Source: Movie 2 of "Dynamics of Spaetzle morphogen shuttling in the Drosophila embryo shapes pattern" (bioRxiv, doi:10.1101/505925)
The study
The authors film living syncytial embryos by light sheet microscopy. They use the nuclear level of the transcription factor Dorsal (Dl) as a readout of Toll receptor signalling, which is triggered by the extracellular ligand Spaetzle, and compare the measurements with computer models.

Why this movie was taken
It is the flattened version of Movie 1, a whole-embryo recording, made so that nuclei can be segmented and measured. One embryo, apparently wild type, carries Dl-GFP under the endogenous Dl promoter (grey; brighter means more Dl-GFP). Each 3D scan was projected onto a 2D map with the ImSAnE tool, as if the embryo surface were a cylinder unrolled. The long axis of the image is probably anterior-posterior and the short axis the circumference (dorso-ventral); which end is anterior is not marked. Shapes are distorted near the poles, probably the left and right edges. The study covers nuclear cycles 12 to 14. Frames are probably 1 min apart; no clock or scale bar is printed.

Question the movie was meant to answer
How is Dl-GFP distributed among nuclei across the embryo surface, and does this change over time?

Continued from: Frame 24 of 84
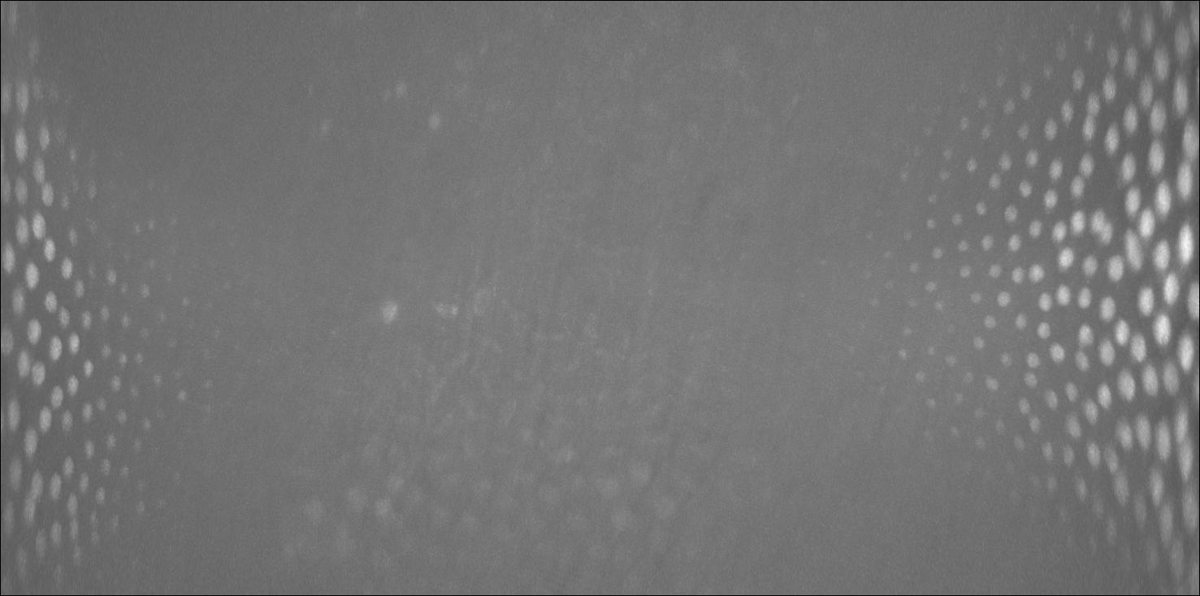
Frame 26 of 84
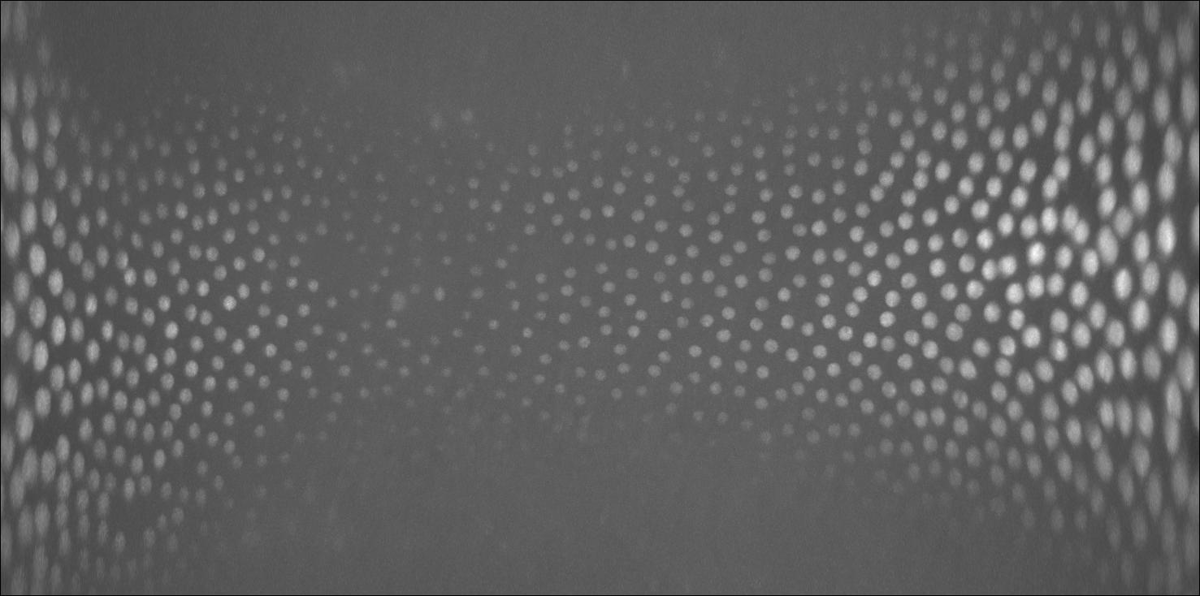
The syncytium has completed mitotic exit along the presumed ventral side, and Dl import now runs from pole to pole. The leading front jumped by roughly a quarter of the embryo's length by frame 25, against about a tenth per frame before, so nuclei in the middle must have exited almost together. The fronts joined by frame 26 nearer the late pole, where nuclei remain smallest and faintest. This matches the off-centre belt that emptied last, so order of entry again predicts order of refilling.

The new nuclei are nearly twice as dense as before mitosis, as expected after division, probably the start of cycle 13. Dl-GFP again falls away from the midline toward the flanks, so the Toll-dependent gradient has survived this division as well.

Near the leading pole, nuclei drift toward mid-embryo, faster after frame 25, supporting recoil or flow. Where the two delayed midline nuclei were, four discrete nuclei now refill, so both probably divided late. The bright body beside them stays single and is fading to a blur, which could be delayed Dl loss or a nucleus that did not divide.

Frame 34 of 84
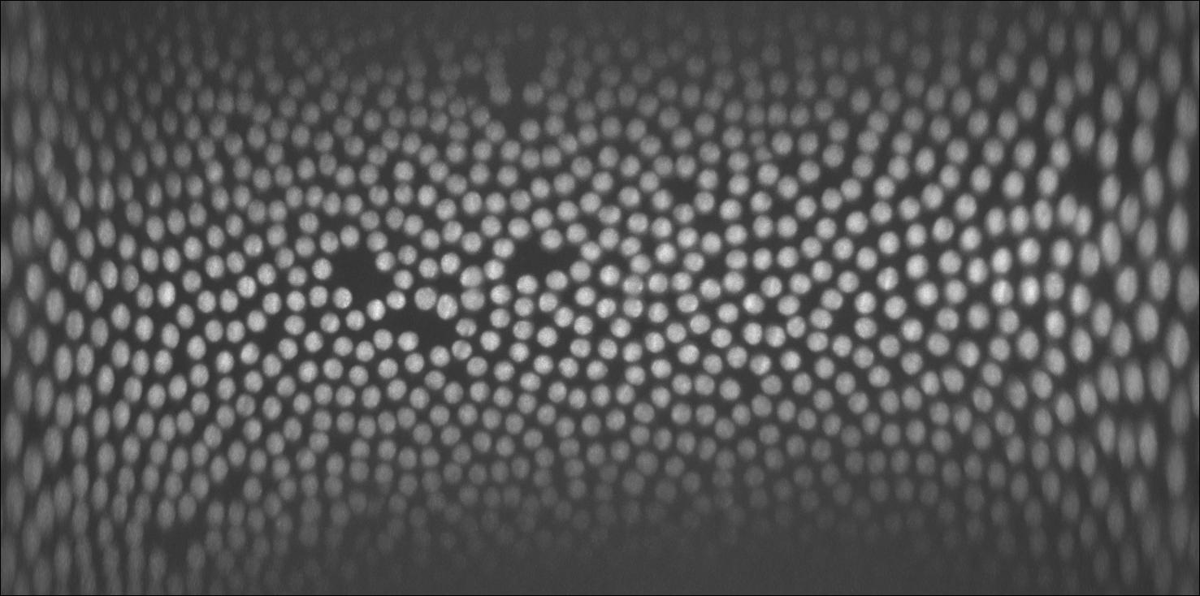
The syncytium is in a longer interphase, and Toll signalling is being read out by nearly the whole nuclear array at once. Mid-embryo nuclei swell and brighten fastest until about frame 29, then change more slowly, while the cytoplasm darkens; import probably approaches balance with export and nuclear growth. Nuclei at the leading pole lose most of their brightness advantage as the others catch up, so that advantage mainly reflected their earlier mitotic exit. Dimmer nuclei become visible farther out on both flanks, yet the fall from the midline persists, so wider visibility need not mean a wider Toll domain.

The leading pole has held Dl for about 12 frames without abrupt loss, against seven last time, supporting cycle 13.

Several nucleus-free gaps remain near the midline. The bright straggler vanishes by frame 29 beside one of them, so delayed Dl loss alone now looks insufficient: it may have failed division and sunk inward, as damaged nuclei do in other fly embryos.

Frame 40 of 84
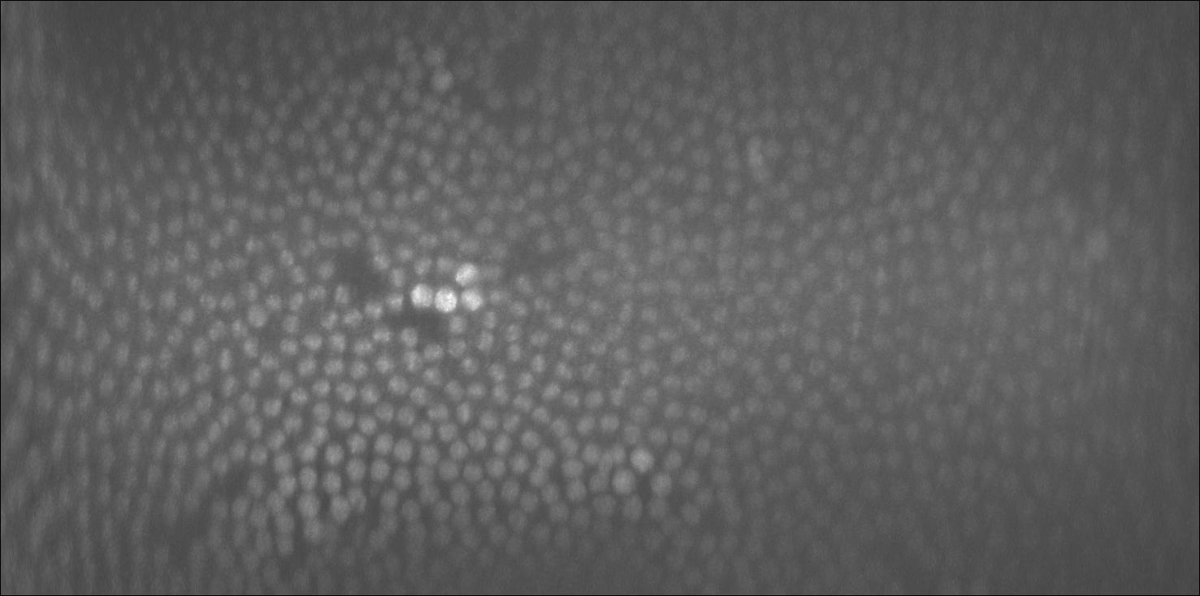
The syncytium has entered another mitotic wave, again dumping nuclear Dl into the cytoplasm while Toll may still be signalling. Nuclear Dl changes little until frame 36; loss then starts at the pole that led last time and crosses mid-embryo by frame 39, with the late pole fading roughly one to two frames behind. The front covers about a quarter of the embryo's length or more per frame, much too fast for ligand loss and consistent with spreading Cdk1 activation. Mid-embryo losses are now about 19 frames apart, against 14 before, supporting cycle 13.

Nuclei fade in place as the midline cytoplasm gains Dl, clearly so even after display scaling is allowed for. Late nuclei on one flank outshine most midline nuclei by frame 40, so this pattern reflects mitotic timing, not Toll activity.

Four midline nuclei beside the gaps hold Dl longest. They can be followed back to four nuclei that refilled around frame 26 where two delayed nuclei had just been, so they are probably the two pairs of daughters and have inherited the delay. That suggests passed-on damage or checkpoint activation. Fewer neighbours alone would probably shorten the cycle, judging from other fly embryos.

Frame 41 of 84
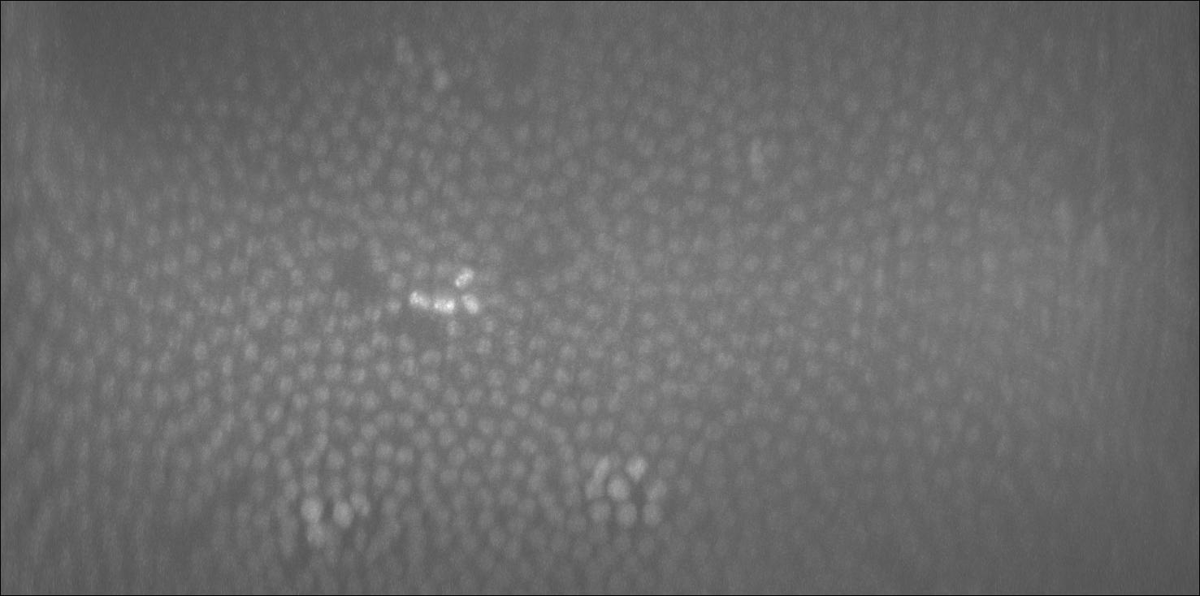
The syncytium is finishing this round of nuclear Dl release, with the late flank sector now following the rest. Most of its nuclei drop within one frame to faint, blurred patches without moving apart, while the cytoplasm brightens, again fitting leaky envelopes. The remaining contrast is almost even from midline to flank, so Dl temporarily says little about the Toll gradient.

Two small flank groups still hold Dl and now stand out sharply from neighbours that have emptied. This suggests a local delay of perhaps a minute where the wave arrives last, although delayed chromosome replication or damage could also contribute.

The four midline stragglers shrink from round nuclei into smaller, granular, irregular bodies, but none clearly splits. Their chromatin is probably condensing, with Dl still trapped or bound to it, as may have happened in the earlier straggler. They therefore seem to be entering mitosis late rather than staying arrested in interphase. The leading pole shows no clear refilling yet.

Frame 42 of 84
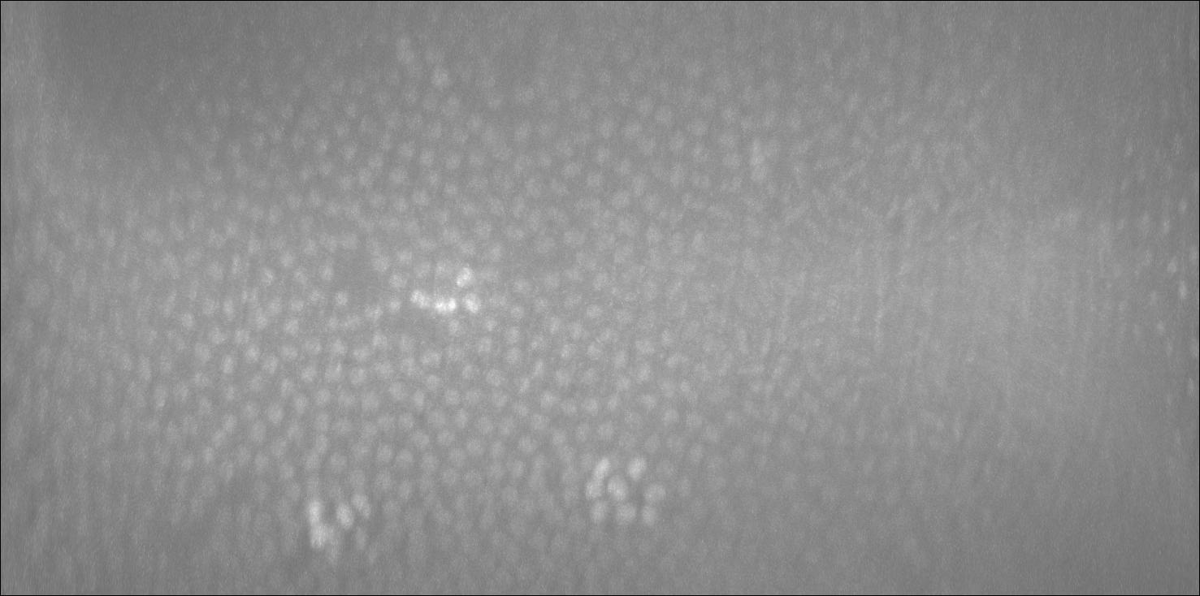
The leading pole is beginning to refill its nuclei with Dl while the rest of the syncytium is still in mitosis. Small, distinct spots appear at its extreme end, concentrated around the presumed ventral midline. Loss began there after frame 36, so this pole again takes about five to six frames from emptying to re-import. Mitosis has probably kept its length even though interphase grew longer.

Just behind, toward mid-embryo, the faint round patches left by emptied nuclei lose contrast, and several stretch into streaks pointing in different directions. These may be spindle regions elongating in anaphase, which exclude organelles and so hold slightly more free Dl; separated daughters are not resolved. Patches toward the late pole stay round, fitting an earlier mitotic phase.

The two flank groups still hold Dl but become more irregular. The midline stragglers stay compact, granular and partly bar-like, as condensed chromosomes on a metaphase plate would, without splitting. The overall brightening of this frame is display scaling and does not mean that more Dl was released.

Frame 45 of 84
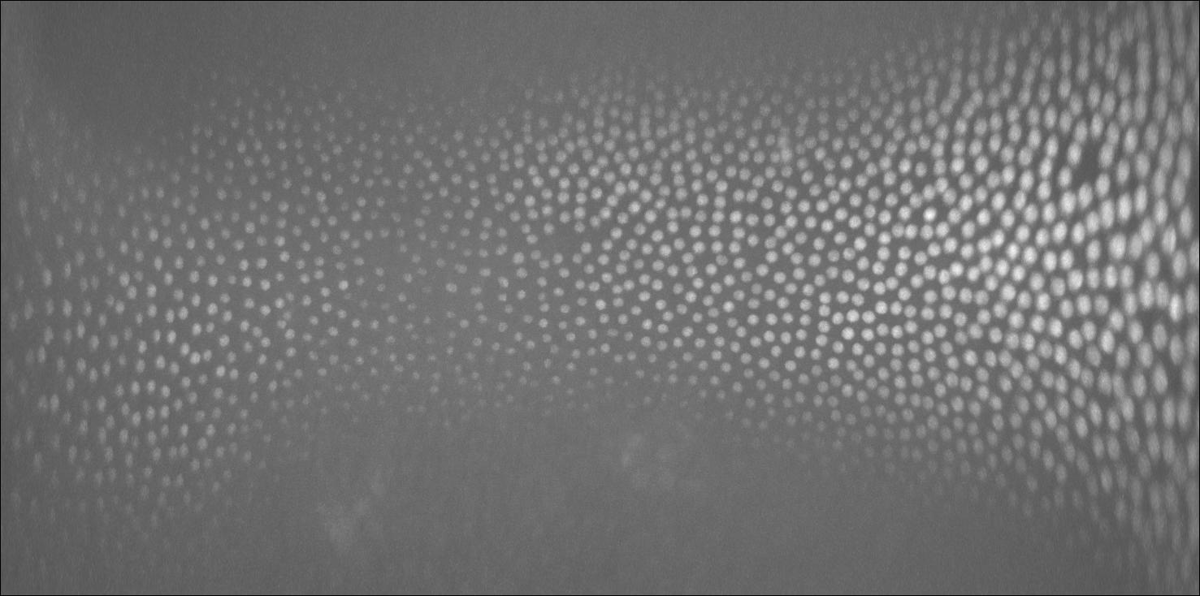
The syncytium has left mitosis and is importing Dl from pole to pole, probably beginning cycle 14, since the nuclei are again smaller and about twice as dense. The leading front advances about a quarter of the embryo's length per frame, faster than the tenth seen earlier and close to the entry wave. The late pole starts at frame 44, and the fronts join by frame 45 where nuclei remain smallest and faintest, nearer the late pole.

By frame 43 streaks fill mid-embryo, then give way to small discrete nuclei, supporting anaphase spindles followed by envelope rebuilding. Behind the front, nuclei swell and brighten as the cytoplasm darkens, with rescaling probably contributing. Dl again falls from midline to flanks, so the Toll-dependent gradient has survived another division.

The four midline stragglers do appear to divide: at frame 44 they are replaced by a cluster of small spots, at least three pairs of which lie on either side of a former plate. They enter mitosis late but reach daughters almost together with their neighbours. The two flank groups differ, still showing single nuclei at frame 44 and only blurs at frame 45, so whether they divided stays open.

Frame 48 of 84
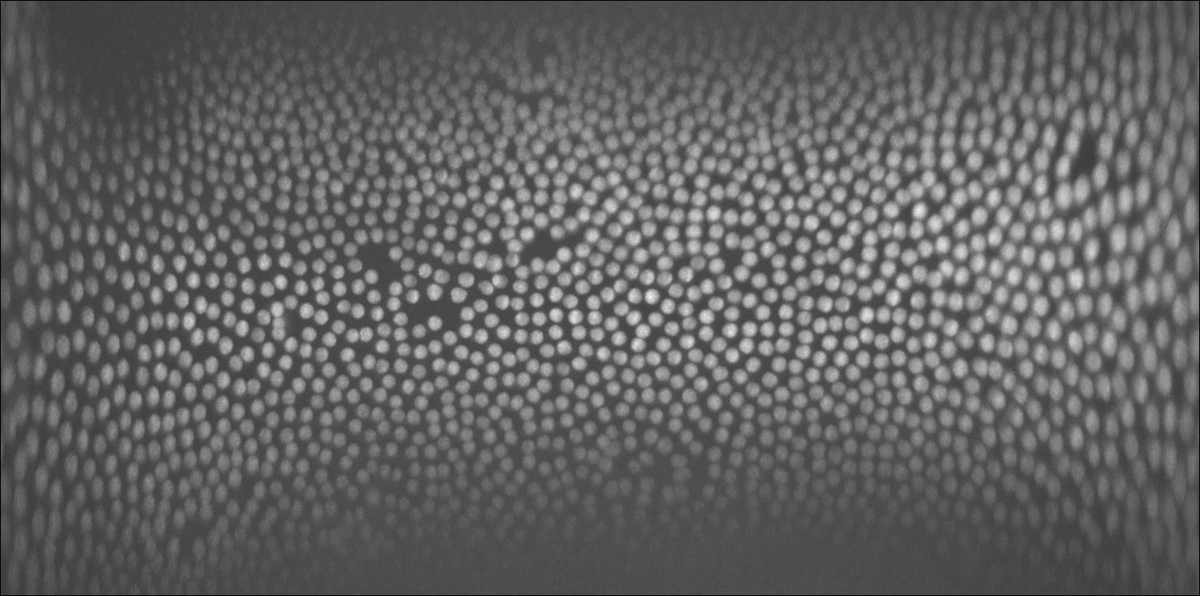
The syncytium is now loading Dl into its new nuclei all at once, turning a wave of mitotic exit into a dorso-ventral readout of Toll. Mid-embryo nuclei, last to re-form, widen about 1.4-fold and brighten by frame 48, fastest before frame 47, so their total Dl must rise more steeply than its concentration. The cytoplasm between them darkens, consistent with import, although rescaling probably contributes. The leading pole's brightness advantage disappears, again marking a head start rather than stronger signalling. Nuclei on both flanks emerge progressively, still dimmer with distance from the midline.

As neighbours fill, sharp nucleus-free gaps appear beside the midline straggler sites. The stragglers' own site holds several Dl-positive nuclei, probably their daughters, so the gaps more likely mark nuclei lost in earlier cycles than a failed division now. The blurs left by the flank groups vanish, and one lies near a sparsely populated patch, which fits failed division and sinking there, although sinking itself is not visible.

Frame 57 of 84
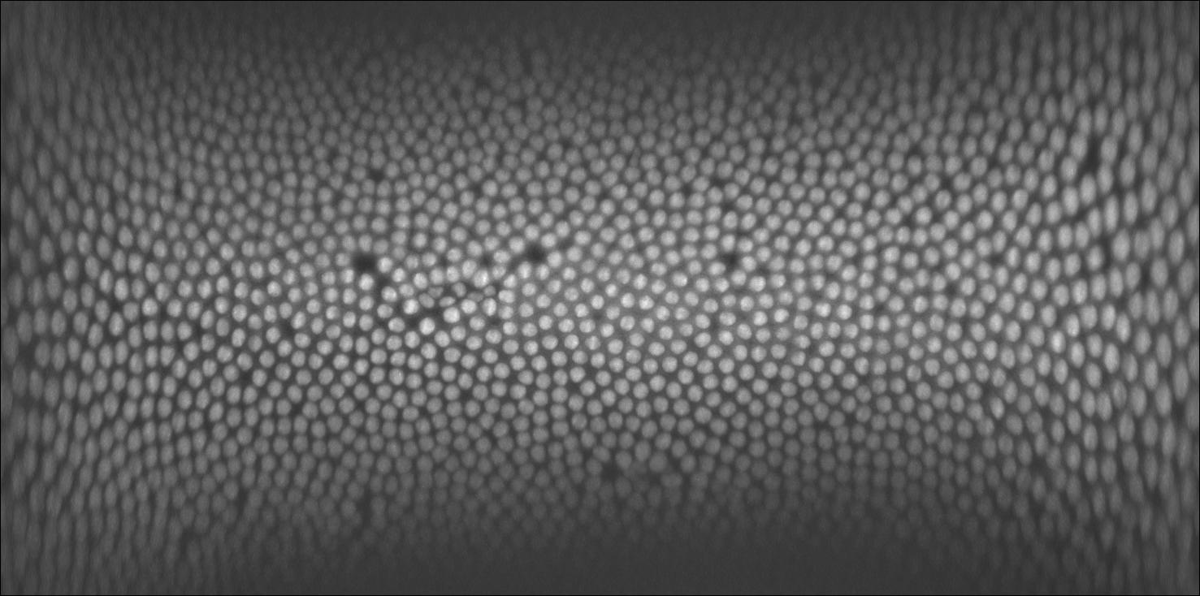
The syncytium is settling into a long interphase in which Toll's readout grows stronger rather than merely persisting. On a fixed intensity scale, from the companion plot of this embryo's nuclei, midline nuclei gain about another 40% of Dl signal between frames 48 and about 54, then level off, although the rescaled display makes them look steady. Outer flank nuclei do not rise with them, so the gradient steepens and its half-width narrows by roughly a tenth. Import near the midline is therefore still outpacing export at first and then probably balances it. Nuclei hardly grow in outline after frame 50 but pack into a more regular mosaic, and one slow-filling patch near a pole now contains visible nuclei.

The midline gaps shrink as neighbours crowd inward, leaving darker, compact holes. Between them, several nuclei become small, angular or flattened from about frame 51. They may be squeezed by neighbours or sinking, so only their tips are seen; the cytoskeleton probably drives the respacing.

No mitotic wave has started, but mid-embryo has held Dl only about 12 frames, similar to the last cycle, so this does not yet confirm cycle 14.

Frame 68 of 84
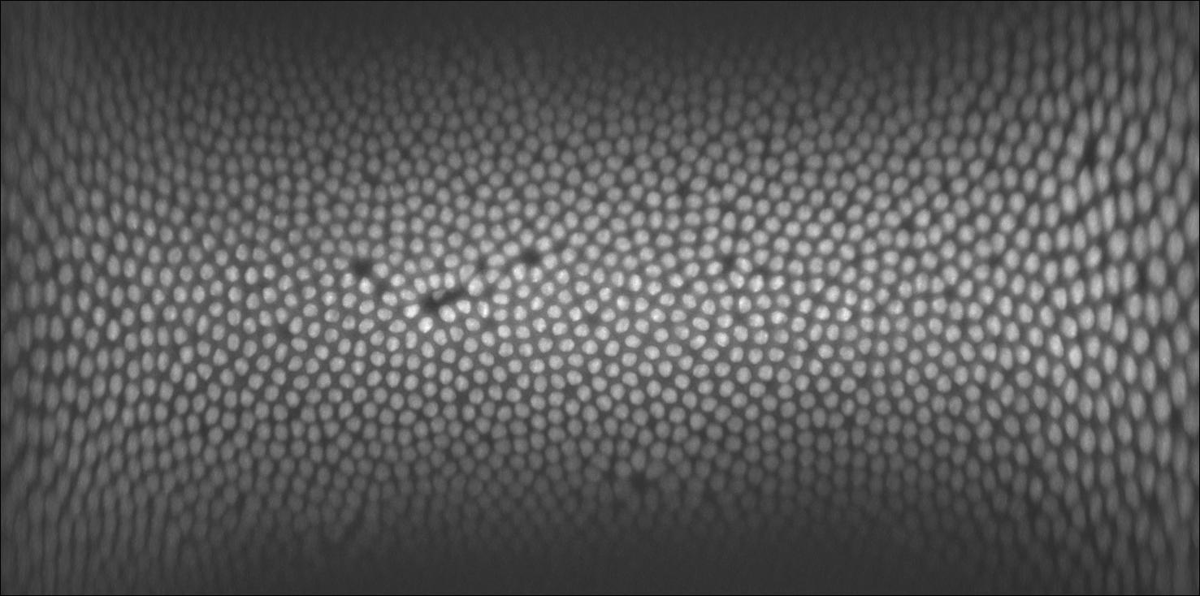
The syncytium has stayed in interphase, and mid-embryo nuclei have held Dl for about 23 frames without a mitotic wave, against about 12 last time. This now supports cycle 14, the long interphase in which the embryo cellularises.

Near the midline gaps, the small, flattened nuclei disappear one by one: several are gone by frame 61, and the last, still sharply outlined at frame 66, is all but lost by frame 68. It can be followed back to the straggler site near the start of this interphase, so it is probably a straggler's descendant. Its neighbours keep their Dl, so local sinking beneath the surface layer explains this better than squeezing alone or a fall in Toll signalling. Neighbours close around the site, leaving a narrow, dark cleft.

Elsewhere nuclei become slightly more oval without changing their outline area. Inward lengthening, as is known in cycle 14, could accompany this but is not visible, nor is membrane growth. On the fixed scale midline nuclei hold steady while outer flank nuclei lose some Dl, so the gradient really narrows, by about a further tenth since frame 57, rather than only seeming to through display scaling.

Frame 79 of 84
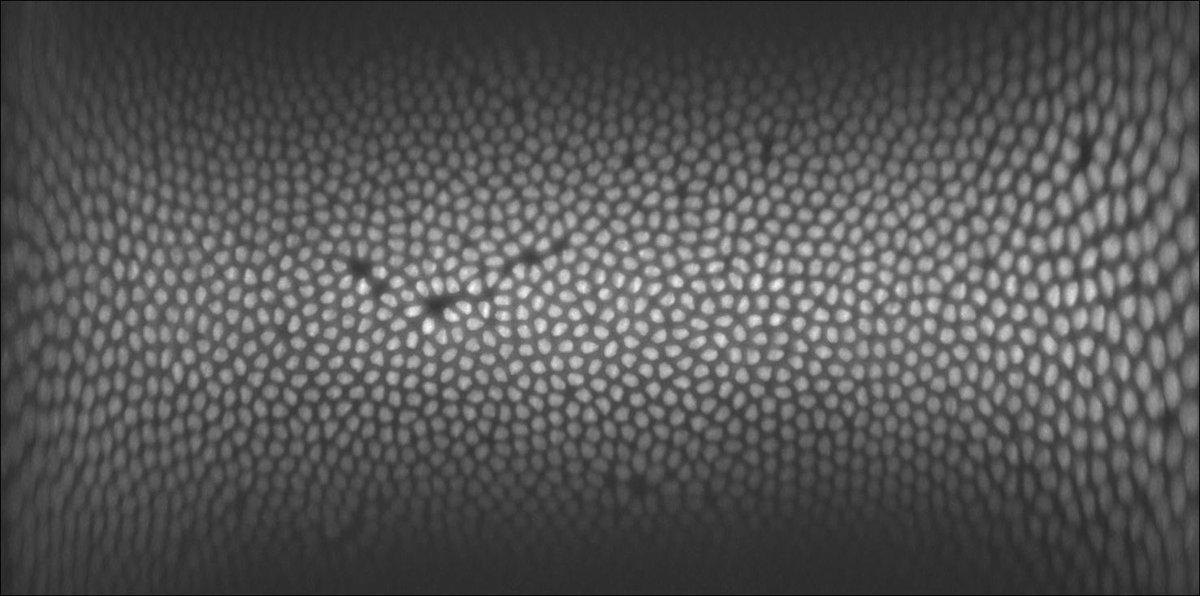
The embryo is holding the long cycle 14 interphase. Mid-embryo nuclei have now kept Dl for about 34 frames, while the Toll-dependent fall from midline to flanks persists. On the fixed intensity scale midline nuclei stay at their plateau and outer flank nuclei decline a little further, so the pattern is maintained ventrally while its edges slowly dim. Sustained Toll activity near the midline would explain this, with Dl probably leaving flank nuclei where little is freed from Cactus.

The nuclei gradually change shape instead: many that were smoothly oval become more elongated, angular or wedge-like, with little displacement. Crowding during cellularisation could do this, as could envelope wrinkling, which in other fly embryos depends on lamina proteins such as Kugelkern. Membranes are unlabelled, so furrow progress cannot be judged.

Around the former straggler sites, the dark clefts lengthen and link into a thin, oblique V, while its central hole, widest around frames 69 to 74, has already shrunk by about a third. Local surface sinking that is starting to even out could explain this better than continued nuclear loss. It is probably not gastrulation: the ventral furrow should run along the midline and form later. Nuclei at one extreme pole dim along with their surroundings, perhaps by leaving the projected layer.

